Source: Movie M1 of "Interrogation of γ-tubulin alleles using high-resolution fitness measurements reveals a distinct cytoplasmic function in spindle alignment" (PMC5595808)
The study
The authors compare two mutant alleles of yeast γ-tubulin (TUB4), Y362E and Y445D, by crossing each into an array of about 4,700 gene-deletion strains (synthetic genetic array, SGA) and measuring how fast the resulting colonies grow. They also film spindles in live cells, but not in this movie.

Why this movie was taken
It illustrates the imaging step of the growth assay. One rectangular agar plate is photographed by a robot after the final pinning, which selects MATa double mutants. Strains are pinned in a regular grid, with at most one colony per grid position. The image is greyscale with no fluorescent marker; colonies look bright on grey agar, and integrated brightness is used as colony density. The text gives one photograph every 2 h for 72 h; the printed clock runs from 0.0 to 74.7 hours. The file repeats images (about 29 distinct). No scale bar is visible. Which γ-tubulin allele and which deletion strains are on this plate is not stated.

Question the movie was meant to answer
How does each colony on the plate change in size and brightness over time, and do the positions differ from one another?

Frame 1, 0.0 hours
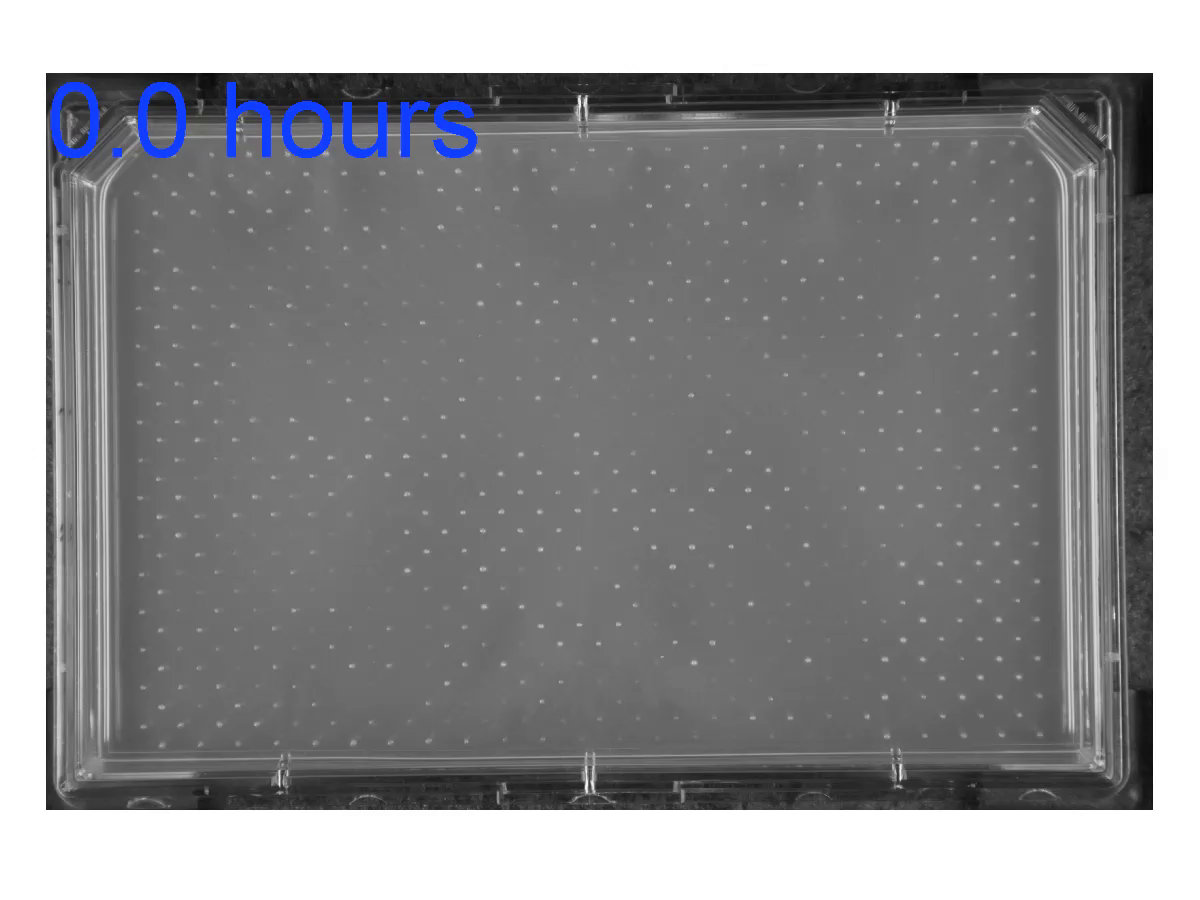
Each spot on this plate is a patch of haploid budding yeast just pinned onto selective agar, where only MATa cells carrying both a γ-tubulin (TUB4) allele and one gene deletion should keep dividing. γ-Tubulin works with Spc97 and Spc98 at the spindle pole bodies, embedded in the nuclear envelope, where it nucleates the nuclear microtubules that build the spindle and the cytoplasmic ones that position it. A cell with a faulty spindle may divide late, held by a checkpoint, or missegregate chromosomes and die. If a deletion removes a gene that the mutant γ-tubulin depends on, the double mutant should therefore form a colony slowly or not at all. The assay reads this indirectly, through the light scattered by the accumulating cells.

At 0.0 h the patches are tiny and well separated, so growth here has barely begun. They already differ: many are distinct, others are barely visible, and some grid positions look empty, especially in the interior. That reflects how many cells the pins delivered, which probably carries over growth on the preceding plate as well as uneven pin contact. A faint spot may still hold viable cells, so only its later growth can separate poor fitness from a small inoculum.

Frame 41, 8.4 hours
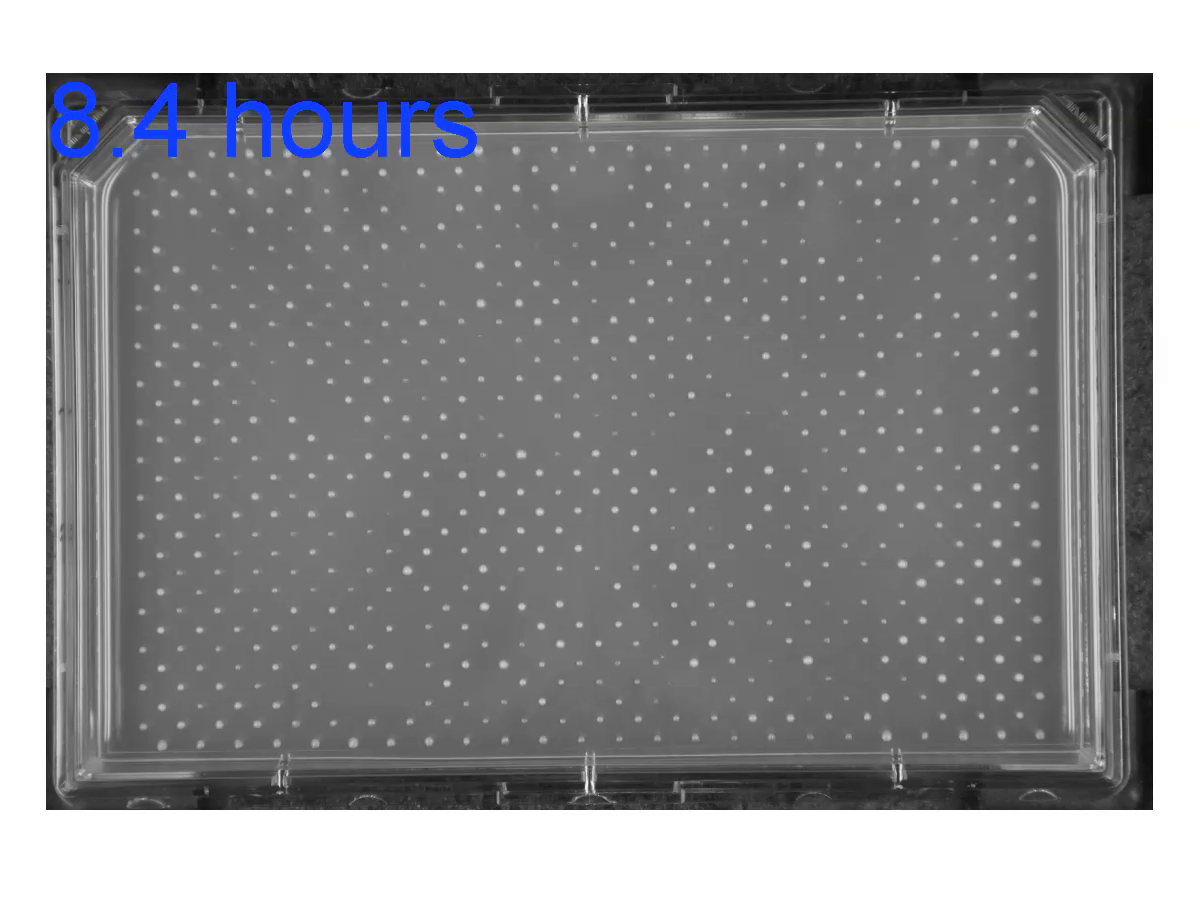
The yeast have resumed dividing on the fresh agar, and most patches are now small, rounded, brighter colonies. They gave little sign of a long lag: integrated brightness of the typical patch had already risen by about a quarter at 2.1 h, rose fastest between 2 and 6 h, and reached nearly three times its starting value by 8.4 h. The slightly slower first two hours may reflect cells leaving a crowded plate and rebuilding ribosomes, but most were probably cycling almost at once. The faint patches, thin enough for brightness to follow cell number roughly, doubled in about 3-4 h, close to typical rates on selective medium. Brighter patches rose more slowly, perhaps because stacked cells add less scattered light.

Many interior positions that were faint or seemed empty at 0.0 h now hold distinct colonies, so they had received viable cells, and their faintness reflected a small inoculum more than inviability. Others remain specks or blanks among growing neighbours. These could be sick double mutants, tiny inocula or unfilled positions. The largest colonies, including many toward one end of the plate, mostly began as the stronger spots, so size still largely follows the starting cell number and cannot yet be read as fitness.

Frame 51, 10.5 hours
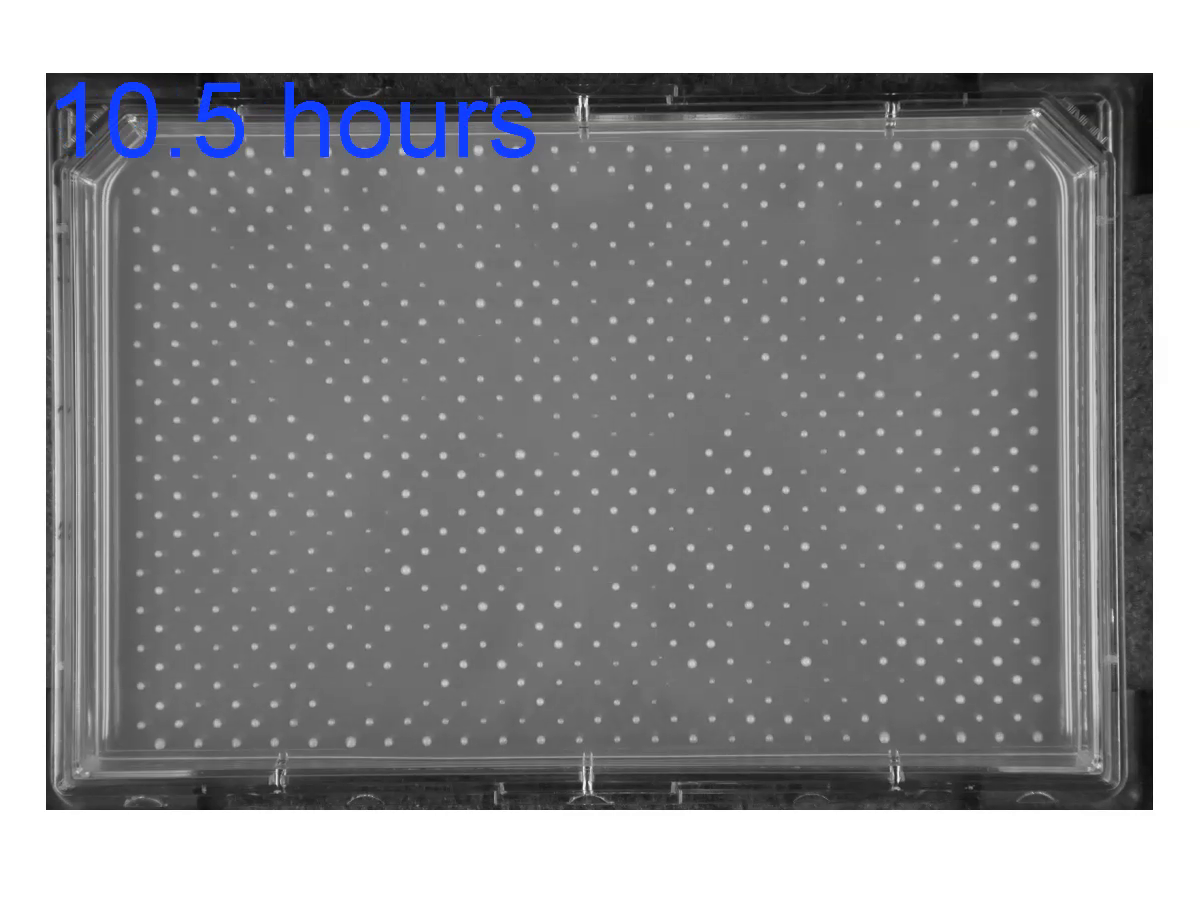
The yeast are still dividing at nearly every occupied position, and most colonies are slightly broader and brighter than at 8.4 h. The typical colony widened by about 7% and its integrated brightness rose by nearly a fifth. If a colony keeps its shape, doubling its volume widens it by about a quarter, as new cells both stack upward and push the rim outward; the widening seen here would then mean only about a quarter more volume. Unless much of the growth is upward, division has already slowed from its pace of the first hours. Brightness adds some information on thickness, which is why the assay integrates it over the colony area.

Several faint patches are now more compact and distinct, so they hold dividing cells. Their larger neighbours have stayed ahead, so starting cell number still largely sets the ranking. A few specks have barely changed, and the blank positions in the interior remain blank. Besides lethal combinations or missed pinning, some blanks could be deletions lying close to TUB4 on the same chromosome, where the needed meiotic crossover is rare and few double mutants form [PMC3692131].

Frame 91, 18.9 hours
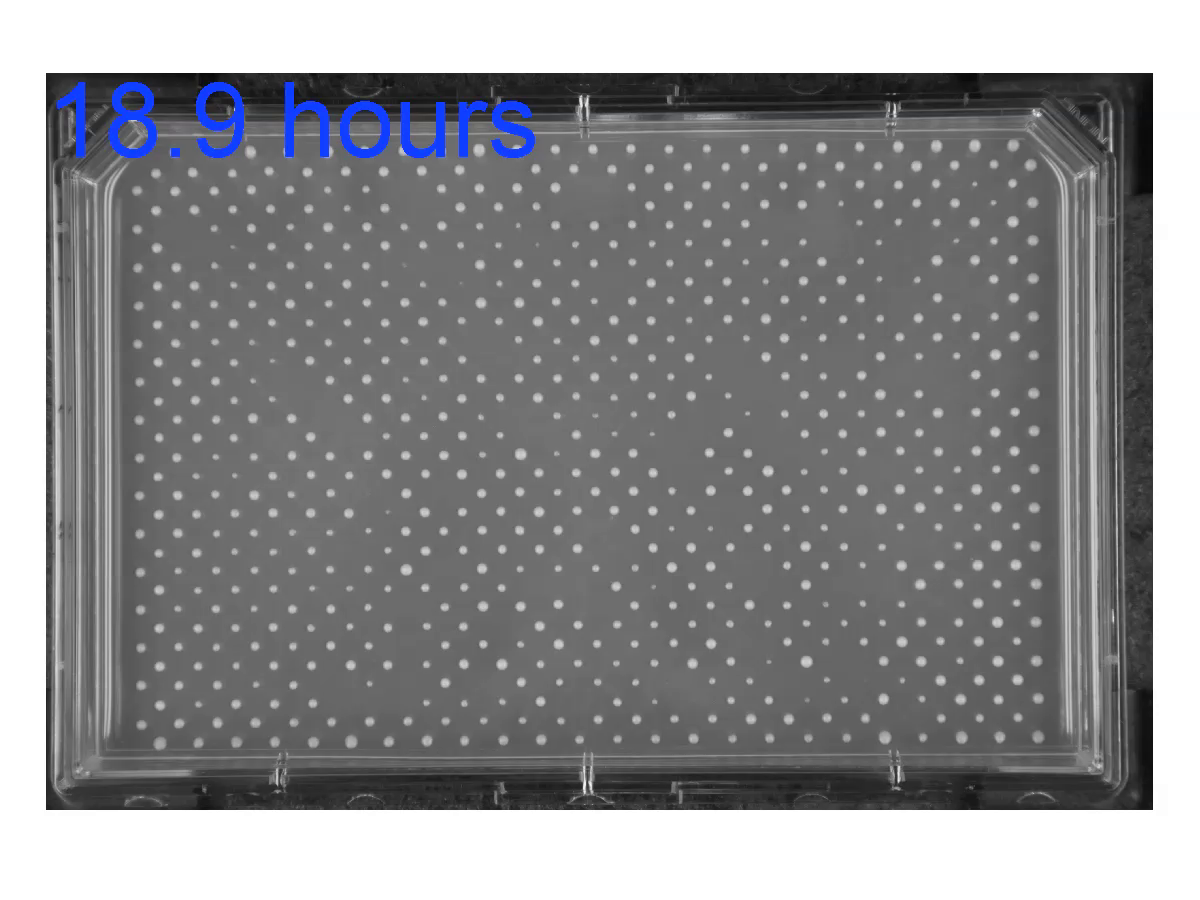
Division has continued across the plate without a visible pause, and nearly every established colony is broader, rounder and brighter. Since 10.5 h the typical colony has widened by roughly a quarter and brightened by about 60%, which would be about one doubling of volume if it kept its shape. The pace fell during the interval: mean brightness rose by about 9% per hour until 12.6 h and about 5% per hour afterwards, against roughly 15% per hour at its peak near 2-6 h. Some new cells probably pile upward where neither measure shows them, but many are probably slowing. In other yeast colonies, cells in the centre stop first and the periphery carries further growth [PMC11058853].

Many former specks are now compact colonies, so a small inoculum delayed them without preventing growth. The smallest colonies have about doubled, a larger fractional gain than that of their neighbours, yet they remain far behind. Ordinary colonies, when they were equally dim, mostly in earlier hours, grew faster than these do now. Slow division or heavy cell loss is therefore plausible, though late timing also counts against them and their genotypes are unknown. The larger interior gaps remain empty. Colonies along the margins are among the largest; fewer competitors may be helping, but many also started ahead.

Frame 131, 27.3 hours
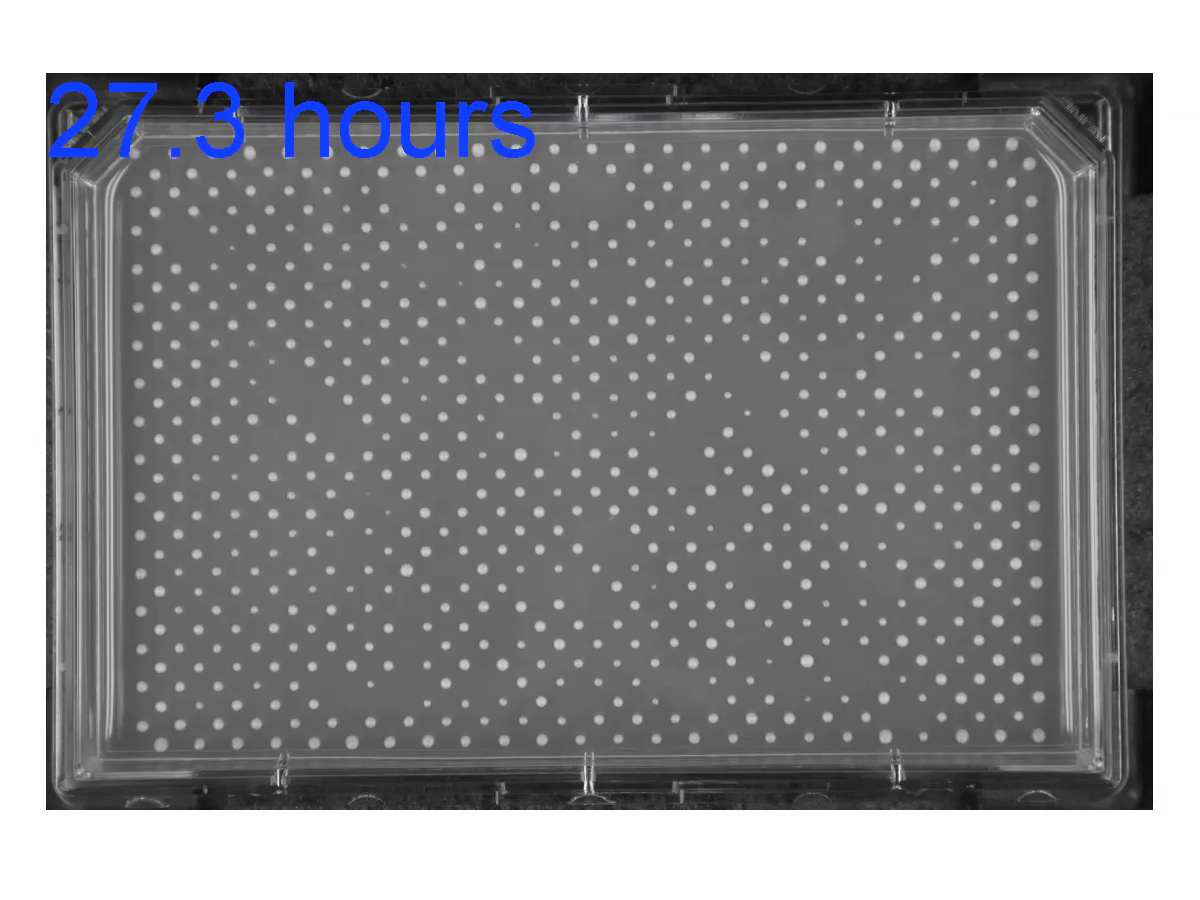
The established yeast colonies are still expanding, but slowly: over these eight hours most became only slightly broader, with no obvious burst or halt. If a colony kept its shape, so small a gain in width would mean less than one doubling of its volume. This strengthens the earlier suggestion that many cells are slowing, although extra height would be hard to see because light scattering changes little once a colony is thick. Probably the cells at the rim, on fresh agar, now do most of the dividing, while glucose and amino acids run short inside.

Once large colonies slow, a healthy colony from a small inoculum should start to catch up. Yet several specks remain far behind, including some beside the interior gap, where few neighbours compete for nutrients. Local crowding therefore explains them poorly; slow division or frequent cell death is more likely, whether from the deletion alone or from its combination with the TUB4 allele. The large gaps stay empty.

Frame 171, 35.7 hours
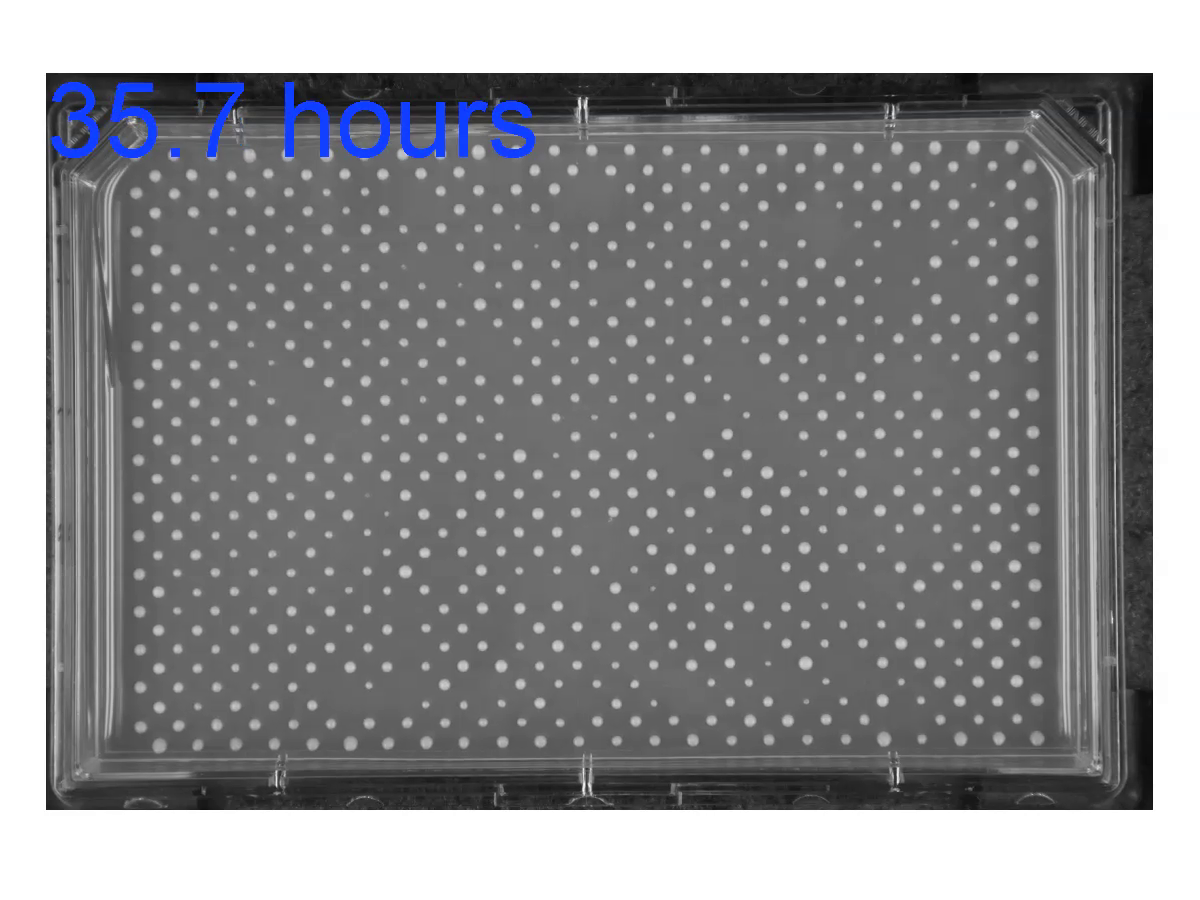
Most of the yeast colonies have nearly stopped gaining visible biomass: over these eight hours they widened very little, and the ranking of large and small colonies is almost unchanged. The slowing is gradual, which fits cells progressively using up local nutrients and leaving the division cycle in G1. A thin layer at the rim may still divide, and added height would be hard to see.

The specks have not caught up even though their larger neighbours have slowed. This supports a lasting growth defect in some of them, but a shortage or drying shared across the plate could also hold back a healthy late starter. Late size is therefore a weaker measure of division rate than the earlier rise.

By 33.6 h a dark slanting line appears at one side wall, and it is longer by 35.7 h, probably where drying agar is shrinking away. Water loss can raise osmotic stress, but the adjacent colonies show no distinct response yet.

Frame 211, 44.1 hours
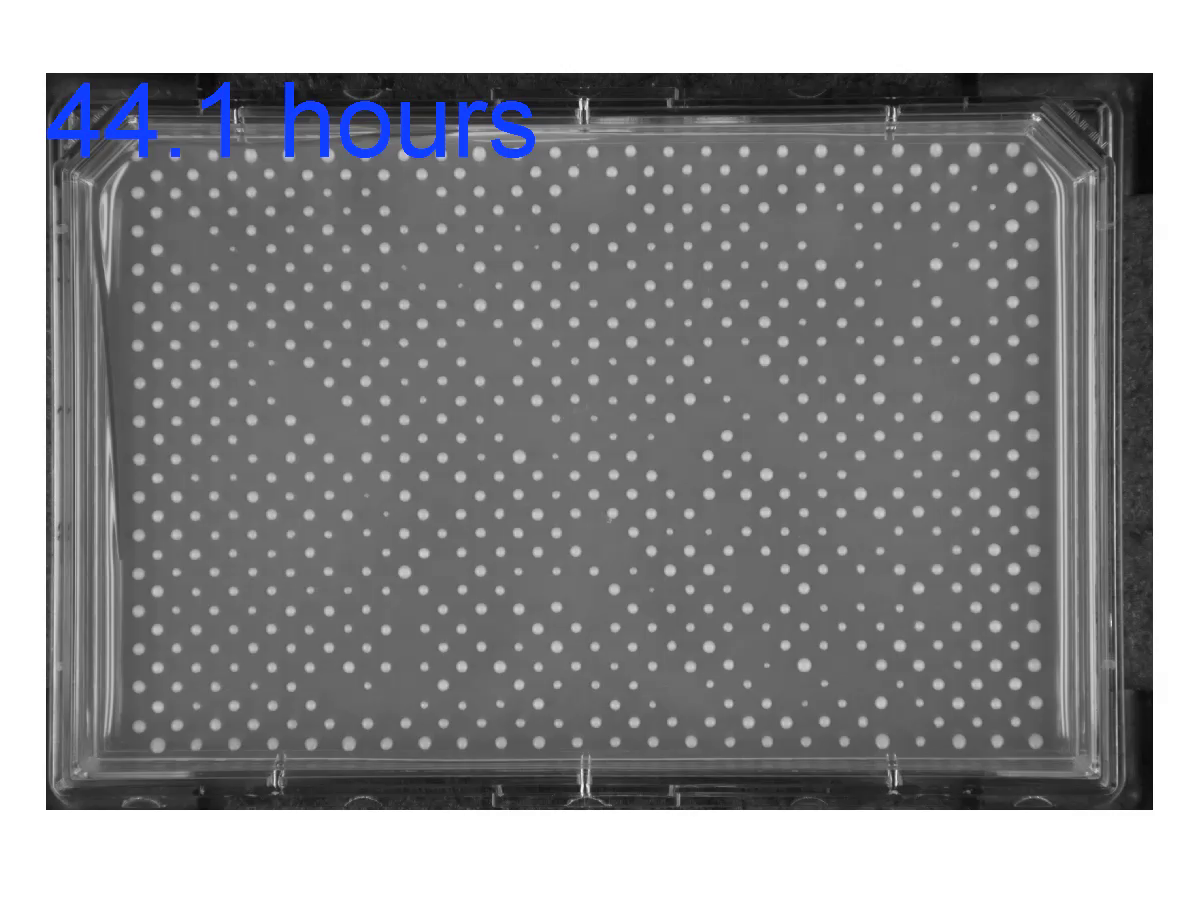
The yeast colonies are now close to a plateau: over these eight hours typical brightness and width rose by only about 2%, and large, small and empty positions kept their ranking. The outermost colonies still gained slightly more, about 4%, so colonies with fewer competitors seem to run out of food a little later. In other yeast cultures, cells that exhaust glucose switch to respiring the ethanol they made, divide much more slowly, then rest mostly in unbudded G1. Something similar is probably happening here, though a photograph cannot separate resting cells from slow division balanced by death. Since γ-tubulin's spindle role matters mainly in dividing cells, the plate now reports little new about it; the differences on view were mostly set earlier.

The specks beside the interior gap still show no clear catch-up.

The dark line has lengthened steadily to run along more than half of the side wall, and the agar has also begun to separate from the adjoining long wall, supporting progressive shrinkage as it dries. The colonies nearest the side wall have slowed no more than those elsewhere, so local drying does not explain a plateau shared across the plate.

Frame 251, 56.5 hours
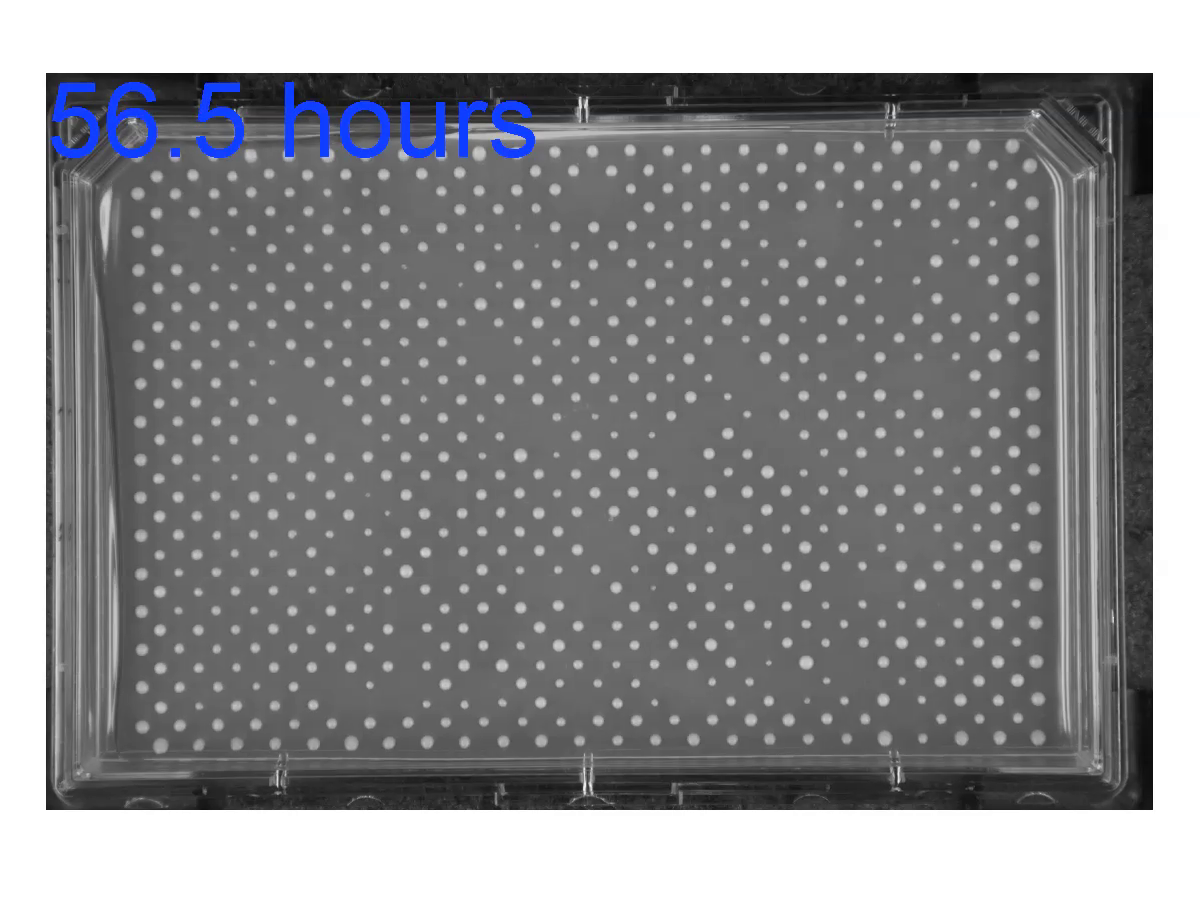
The yeast colonies have stayed on their plateau: over these 12 hours the typical colony's width and brightness changed by 1% or less, and the ranking is unchanged. Only the outermost colonies crept up, by two or three per cent, which again suggests that food lasted slightly longer there. One doubling of volume in that time would widen a shape-keeping colony by about a quarter, which should show, so net growth is now far slower than that. Most cells are probably resting, although division balanced by death, or growth in height alone, would look the same.

The specks beside the interior gap, and those scattered elsewhere, also stay small, and the empty positions remain empty. In other yeast studies, sick mutants sometimes regain growth when a rare cell acquires a suppressor mutation or an extra chromosome, and its descendants take over. No speck shows such a late surge, but a drying plate short of nutrients would leave little room for one.

The gap now runs almost the whole length of the side wall and has lengthened along the adjoining long wall, yet the colonies beside it show no distinct response and the spacing of the array has not measurably shrunk. The agar is probably receding at its edges and thinning more than contracting under the colonies.

